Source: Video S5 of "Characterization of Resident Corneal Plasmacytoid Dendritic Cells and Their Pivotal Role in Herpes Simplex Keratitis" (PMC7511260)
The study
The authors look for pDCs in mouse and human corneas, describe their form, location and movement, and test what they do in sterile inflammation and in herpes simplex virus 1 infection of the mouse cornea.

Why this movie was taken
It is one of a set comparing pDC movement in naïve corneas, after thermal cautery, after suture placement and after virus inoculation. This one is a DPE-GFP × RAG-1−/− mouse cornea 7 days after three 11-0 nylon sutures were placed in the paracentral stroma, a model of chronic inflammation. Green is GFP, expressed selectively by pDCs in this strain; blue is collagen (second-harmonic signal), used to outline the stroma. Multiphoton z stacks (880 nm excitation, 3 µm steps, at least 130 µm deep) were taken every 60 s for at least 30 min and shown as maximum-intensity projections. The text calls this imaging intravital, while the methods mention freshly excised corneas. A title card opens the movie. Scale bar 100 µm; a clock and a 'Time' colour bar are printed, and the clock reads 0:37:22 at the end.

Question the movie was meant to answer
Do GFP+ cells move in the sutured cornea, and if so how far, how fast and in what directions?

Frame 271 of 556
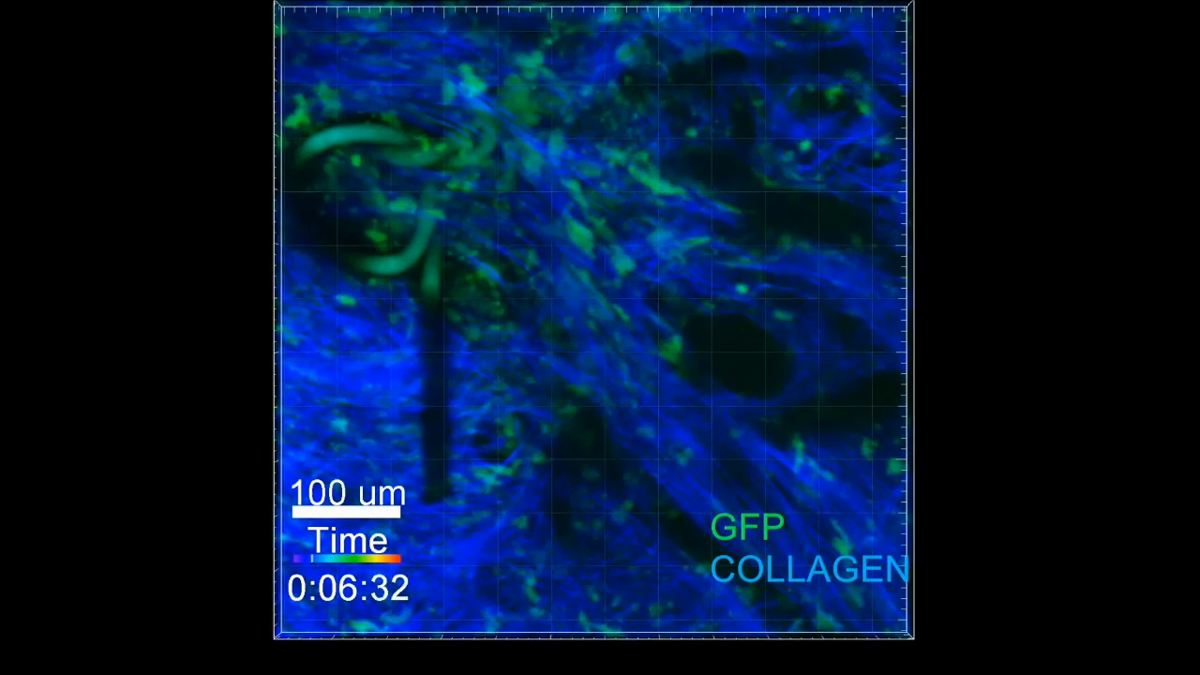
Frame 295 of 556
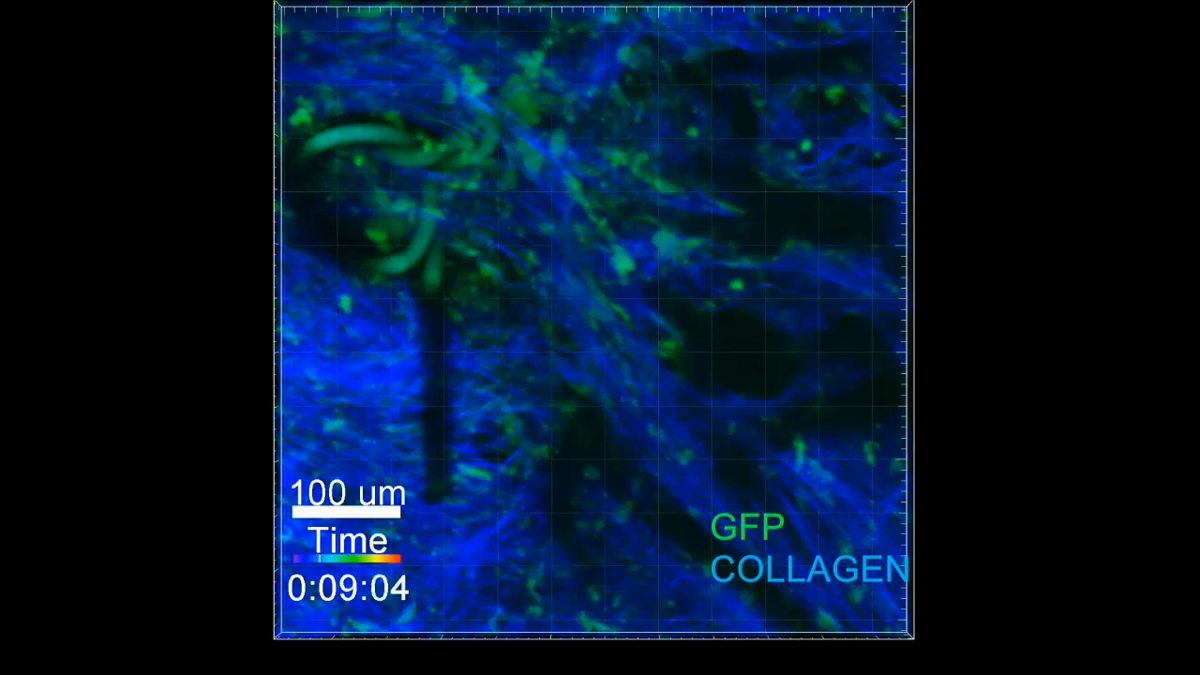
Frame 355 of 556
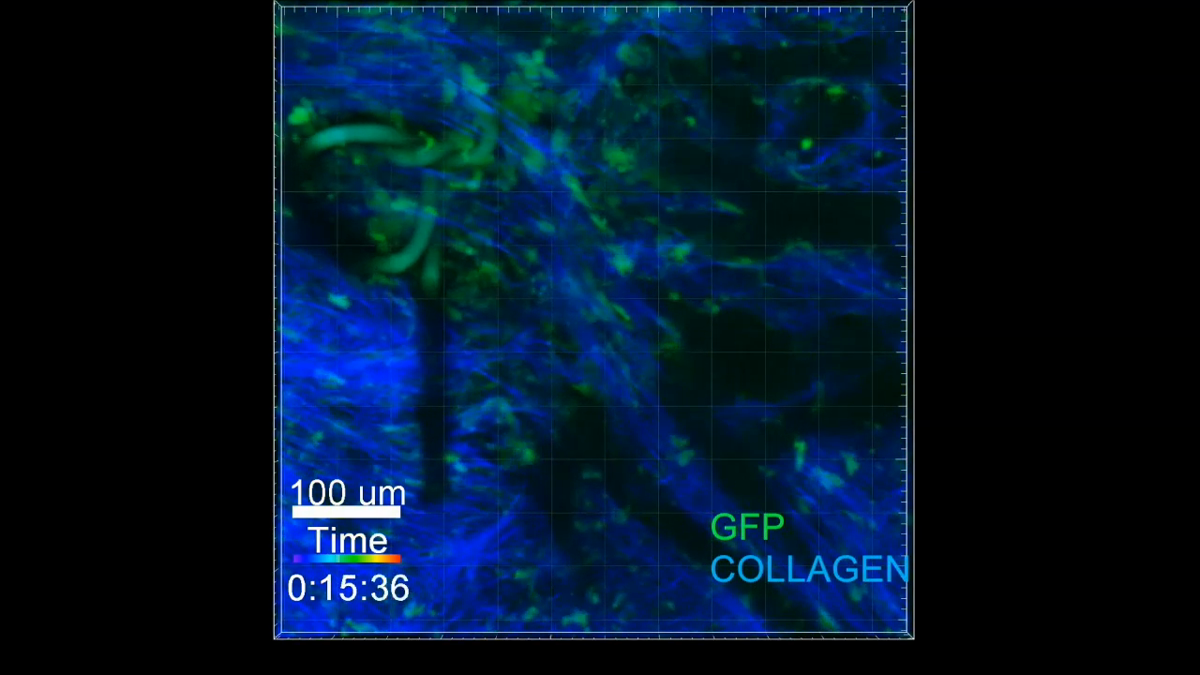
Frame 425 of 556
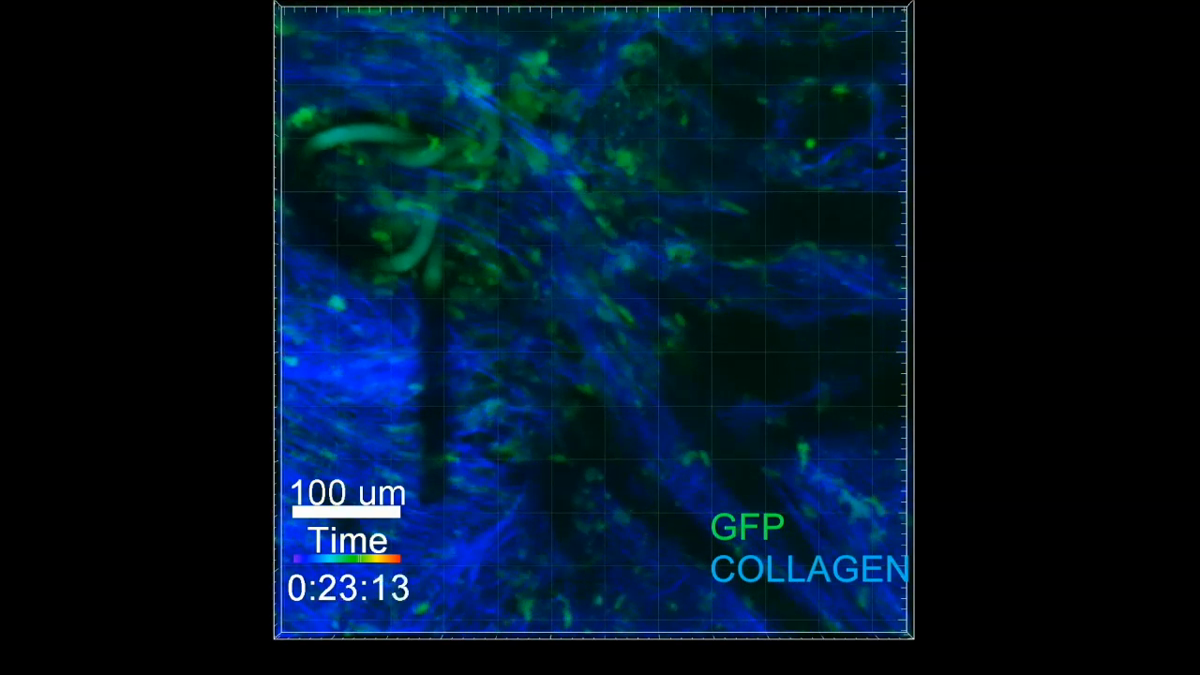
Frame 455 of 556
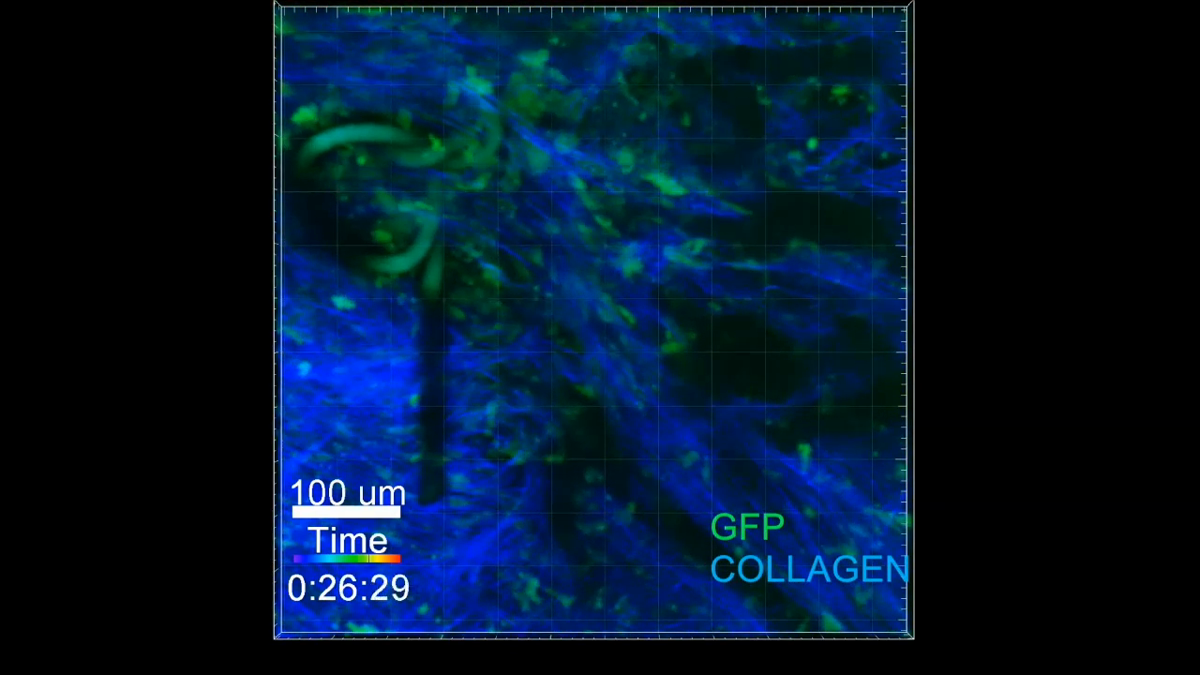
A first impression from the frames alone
A pDC appears to cross the suture shaft from one margin to the other. Seen: a GFP+ body approaches the band-side margin from about 7:58, sits there from about 11:14 to 19:57, then sends a thin streak into the dark shaft at 21:46-23:34. Faint GFP spans the shaft at 25:23-26:51. A body is emerging on the opposite margin at the same level by 28:40 and is compact and bright there at 30:29-32:18, while the original margin position empties. By eye the signal moves about 50 µm in total; the shaft's own drift of roughly 11 µm is too small to explain it. The notes recorded a cell halting at this margin and, separately, new bodies on the other margin; the sampled frames suggest these are one cell. Inference: a pDC pauses, flattens or threads over, under or along the probable nylon track, then rounds up on the far side, so the foreign body would be a passable surface and not an end point or barrier. Dimming during the crossing would fit thinning or shading by the shaft.

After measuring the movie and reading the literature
Immune cells appear to slip past a suture
In one inflamed mouse cornea, a green immune cell waits beside the narrow dark track of a buried suture, puts a thin arm across it and seems to re-form on the other side, and a second, fainter sequence of the same kind occurs higher up the same track.

What cannot be tested comes first: the movie is a projection, so nobody can see from it whether a cell passes over, under or along the nylon, and no other movie of the paper shows a suture track.

A buried suture leaves a straight, collagen-free track about 24 um wide. The first reader thought one GFP+ cell, presumed a plasmacytoid dendritic cell, passes from one side to the other. I rebuilt the 104 time points and measured green on both margins and inside the track, following its drift.

The reported sequence is there. A bright body stays at the band-side margin from about 11 min and dims between about 16 and 21 min. At 21.8 min a thin process leaves it and spans the track. With the software's grid-line rows removed, signal in the track rises from 4 to 20 units above a control stretch, against a spread of 0.8. The first body is essentially gone by about 24-26 min. A body is first seen on the other margin at 26.1 min and grows to 17.7k units, against 20.2k at the original's peak. The move is about 44 um relative to a track that drifts 13 um.

A further check corrected my first report. Three new bodies appear on the far margin in this movie. Besides the reported one, a second follows the same order at another level: a dim body pokes in from the band side, a spot shows inside the track, and a compact body emerges opposite, in about 6 min. The third has only a faint smear before it. So 1 of 3 is complete, 1 of 3 partial, 1 of 3 unclear. One spot inside the track never emerges.

One cell crossing is the simplest reading of the reported event (about 75%). Against it, the light is not conserved: the total falls by about 90% or more for several minutes, and only part of this is shared with a stationary neighbour. A mid-track blob moves backward while the far body already exists, and a faint remnant stays behind. In the second sequence the entering body is much dimmer than the emerging one. Two cells, one sinking and one surfacing, remain possible (about 17%). The track is probably not an absolute barrier to these cells; a 'passable surface' goes beyond the data.

The paper pools tracks and does not describe this in what I examined. Protrusion-first squeezing is known in sutured cornea for lymphatic walls (PMC3197633); a zebrafish suture study discarded cells coincident with the suture (PMC6899018). What is new is the setting, not the behaviour, and it needs the raw z stacks.

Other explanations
1. TWO CELLS, one leaving in depth and one surfacing (about 17%). For: near-total loss of signal at f404, right remnant, rightward mid-shaft blob; mismatch of brightness and the gap in event 2. Against: a bridge joins the sites, and in 2 of 3 left emergences clear in-shaft signal comes first at the same level. A chance rate could not be set from three events.

2. CELLS RESIDENT IN OR BENEATH THE TRACK that surface at its edge, part of rival 1. For: the in-shaft spot with no visible source or exit. Against: right-side bodies precede events 1 and 2.

3. LONG PROCESS, contact or transfer only (about 4%). For: the bridge lasts about 9 min. Against: loss on the right and a similar gain on the left.

4. FOCUS SHIFT or nylon optics (about 4%). For: a brightness step at f411 when the streak is first seen (left collagen 113 to 132). Against: the streak changes angle and shape, control rows flat; event 2 starts at f378, away from that step.

5. GRID LINE: excluded (constant, rows removed). SHAFT DRIFT: excluded (13 um).

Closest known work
NEAREST: PMC3197633 (opened): intravital two-photon in mouse corneas with 11-0 nylon sutures; 7 transmigrating cells put a leading protrusion through a lymphatic wall, then squeeze through in 1-5.5 min. Same: tissue, model, protrusion-first passage, minutes. Differs: vessel wall, autofluorescent cells, no suture crossing in the passages read.

PMC6899018 (opened): live zebrafish macrophages beside nylon and vicryl sutures; slower at 28 days. Cells coincident with the suture were excluded as misdetections.

PMC7227427 (opened): cDC speeds in mouse cornea; nerve contact slows them.

PMC7511260 (opened): source paper.

Search lists only, not opened: PMC6266730, PMC6257957, PMC11338266.

LEFT AS NEW: GFP+ cells of a pDC reporter passing a suture track, one complete and one partial sequence. Eight searches listed no report of it.

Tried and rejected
Grid line as the streak: rejected. First kymograph at y 465-487 missed the crossing level; redone. Upper left-margin cell as source of event 1's left body: rejected. Drift: rejected. 'GFP conserved throughout' failed: the total drops by about 90% or more. My first statement that nothing like it occurs elsewhere on the shaft was wrong: the short in-shaft spot at y 380-390 precedes a new left body. Third left body as a crossing: not counted (faint smear only). Lower in-shaft spot: no emergence.

